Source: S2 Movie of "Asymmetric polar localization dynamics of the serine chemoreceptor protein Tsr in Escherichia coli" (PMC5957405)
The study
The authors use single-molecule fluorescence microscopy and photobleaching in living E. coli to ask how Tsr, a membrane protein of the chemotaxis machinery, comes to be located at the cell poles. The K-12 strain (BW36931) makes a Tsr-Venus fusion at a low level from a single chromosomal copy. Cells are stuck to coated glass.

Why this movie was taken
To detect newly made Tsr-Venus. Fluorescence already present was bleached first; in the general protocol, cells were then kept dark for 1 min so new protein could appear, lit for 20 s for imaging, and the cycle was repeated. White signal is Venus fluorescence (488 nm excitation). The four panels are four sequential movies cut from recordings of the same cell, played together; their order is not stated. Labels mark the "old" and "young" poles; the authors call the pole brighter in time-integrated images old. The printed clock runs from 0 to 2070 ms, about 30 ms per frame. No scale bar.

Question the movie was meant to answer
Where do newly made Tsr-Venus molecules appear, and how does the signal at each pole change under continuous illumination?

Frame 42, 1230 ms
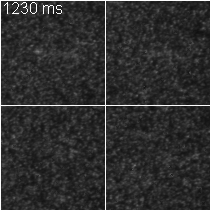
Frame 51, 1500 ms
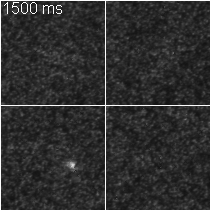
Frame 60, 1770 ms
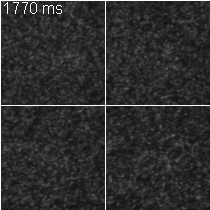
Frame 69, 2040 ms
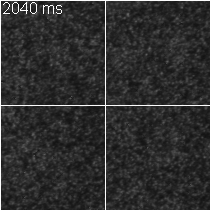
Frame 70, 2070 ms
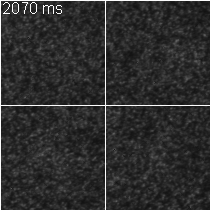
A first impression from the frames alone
A bright Tsr spot appears late and stays fixed at a quarter-cell position, where no polar cluster sits. Seen: after about half a second with no clear spot in this recording, a compact spot is present at 1470 ms, bright at 1500-1530 ms and nearly gone at 1590 ms. It does not move toward the pole. It is brighter than any of this recording's late young-pole returns. Established: lateral chemoreceptor clusters in E. coli have been reported to favour future division sites, including quarter positions. The earlier notes call it a possible lateral cluster but do not make this positional link. Inference: it could be one or a few Tsr-Venus held in a young lateral array, or a receptor immobilised where it was inserted. The latter would be a rare view of the intermediate the study looks for. A recovered dark tag or a chance slow receptor remains possible, and this is one event.

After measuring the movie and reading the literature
One receptor pauses briefly near the young pole
Once in four recordings of one bacterium, a single flash from a sensor protein stayed still for about a tenth of a second roughly a third of a micrometre from the young cell end's bright spot, which fits the brief pauses the authors already describe and gives no evidence for a receptor cluster at a future division site.

What would test the proposed cause - CheW/CheA or FtsZ co-imaging, a cheA cheW deletion, blocked synthesis - is not available, so cause is untested. The tests that could be run do not support a quarter-cell site.

The flash itself is real. In one of four recordings of one cell a point-like Tsr-Venus spot appears at 1470 ms, stays four to five frames and is almost gone at 1590 ms, at about 20 times the background spread. It sits three-quarters of the way from old to young focus. Its steps of 18-32 nm equal the jitter of spots held at poles. Of 28 off-pole runs in the four recordings it alone lasted three frames or more.

It was not diffusing freely at the 0.4 um2/s the paper gives for its mobile fraction (P about 5e-5). Against my first reading, trapping in the paper's 170-290 nm compartments at that speed also fits poorly (P 0.02 and 0.002), whereas slow diffusion of 0.01 um2/s or less, or a hold of about 100 nm, fits. So the molecule was slow or held; four frames cannot say by what.

A quarter position is not distinguishable here from 'beside the young pole'. By an inferred scale the foci are 1.4 um apart and the spot 0.35 um from the young focus, so the authors' 0.5-um rule would probably count it as polar. The site is not lit in any of the three other recordings (0 of 195 frames) or in 60 other frames of this one, and the pre-bleach average has no focus there. A tiny unlabelled array would escape all this.

Brief off-pole stops exceed a shuffled control in three of five other movies and equal it in two. Their positions differ between cells: 0.75-0.79 in s005, near half-way in S1 and s007. The last two show that lasting or repeated off-pole sites do occur, which keeps the array rival alive at 0.12.

The paper reports the class: temporary binding near the young pole, side hot spots in Fig 4, 421 of 2,356 new spots in the central region. Fig A traces only the poles, so this event is unplotted. Lateral small clusters and solitary receptors were mapped by Greenfield 2009; static lateral clusters by Koler 2018. What is left as new is one event.

Inference: a single receptor, slow or held near the young pole, lit by dark-state recovery or late maturation. First light cannot mark insertion, because Venus matures first.

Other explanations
1) Receptor held in a young lateral array at a quarter site: 0.12. For: about a quarter of cell length; immobile beyond compartment trapping; lasting off-pole sites do occur in other cells (s007 near 0.5; three S1 runs at 0.48-0.54, off-axis 2.8-4.0 camera px). Against: no reuse in 0 of 3 other recordings or 60 other frames; no focus in the pre-bleach average; short cell, site only 0.35 um from the young focus. A mostly unlabelled array would escape these tests, so this is disfavoured, not excluded. 
2) Receptor immobilised where it was inserted: 0.05. Against: Venus matures after synthesis, so first light does not mark insertion (established knowledge); no synthesis block. 
3) Chance slow stretch of a receptor freely diffusing at 0.4 um2/s: 0.02 (P 5e-5 per track). 
4) Contaminant on glass or codec artefact: 0.05. Against: PSF-shaped over four frames, inside the cell, background frame-to-frame correlation 0.06. No raw data to close this. 
5) Other, including a small moving oligomer or outer edge of the young-pole cluster: 0.06.

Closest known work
Nearest: PMC5957405 (opened in full, source): same strain and experiment, reports temporary binding near the young pole and 421 of 2,356 central spots; what is left is one untraced event. 
PMC2691949 Greenfield 2009 (opened, passages): PALM shows small lateral clusters in about 95% of cells and solitary receptors; 38% of Tar outside large clusters; spacing explained by stochastic self-assembly. Same kind of off-pole object; differs in protein (Tar, CheW, CheY) and lacks a timed event after bleaching. 
PMC6202326 Koler 2018 (opened, passages): lateral clusters static relative to the cell wall for generations; mobility of receptor complexes differs between pole and side. Differs in timescale and cluster size. 
PMC5364426 (search summary only). Thiem 2007 and Oh 2014 were not found in the searchable set; known here only through the source's text.

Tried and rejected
Site reuse: BL outside event mean 5.7, max 22.2 (f17); TL 9.6, max 27.7 (f7); TR 9.6, max 27.9 (f7); BR 7.7, max 27.6 (f9); mirror flank means 8.3-13.2, with one BR frame at 45.1. The BL f17 value is 4.5 background sd, but other cell-body sites peak at 17-28 as well, so it is not counted as a return. 
Common quarter site across movies: runs lie at 0.48-0.54 (S1), 0.78 (s004), 0.75-0.79 (s005), 0.52-0.85 (s006), about 0.5 (s007); not common. Limits: pole positions set by eye, four movies sampled every 2nd or 3rd frame, run criterion 3 kept frames there and 4 in s005. 
Compartment trapping at 170-290 nm, which I first thought sufficient, came out unlikely. Free diffusion and pure noise rejected.

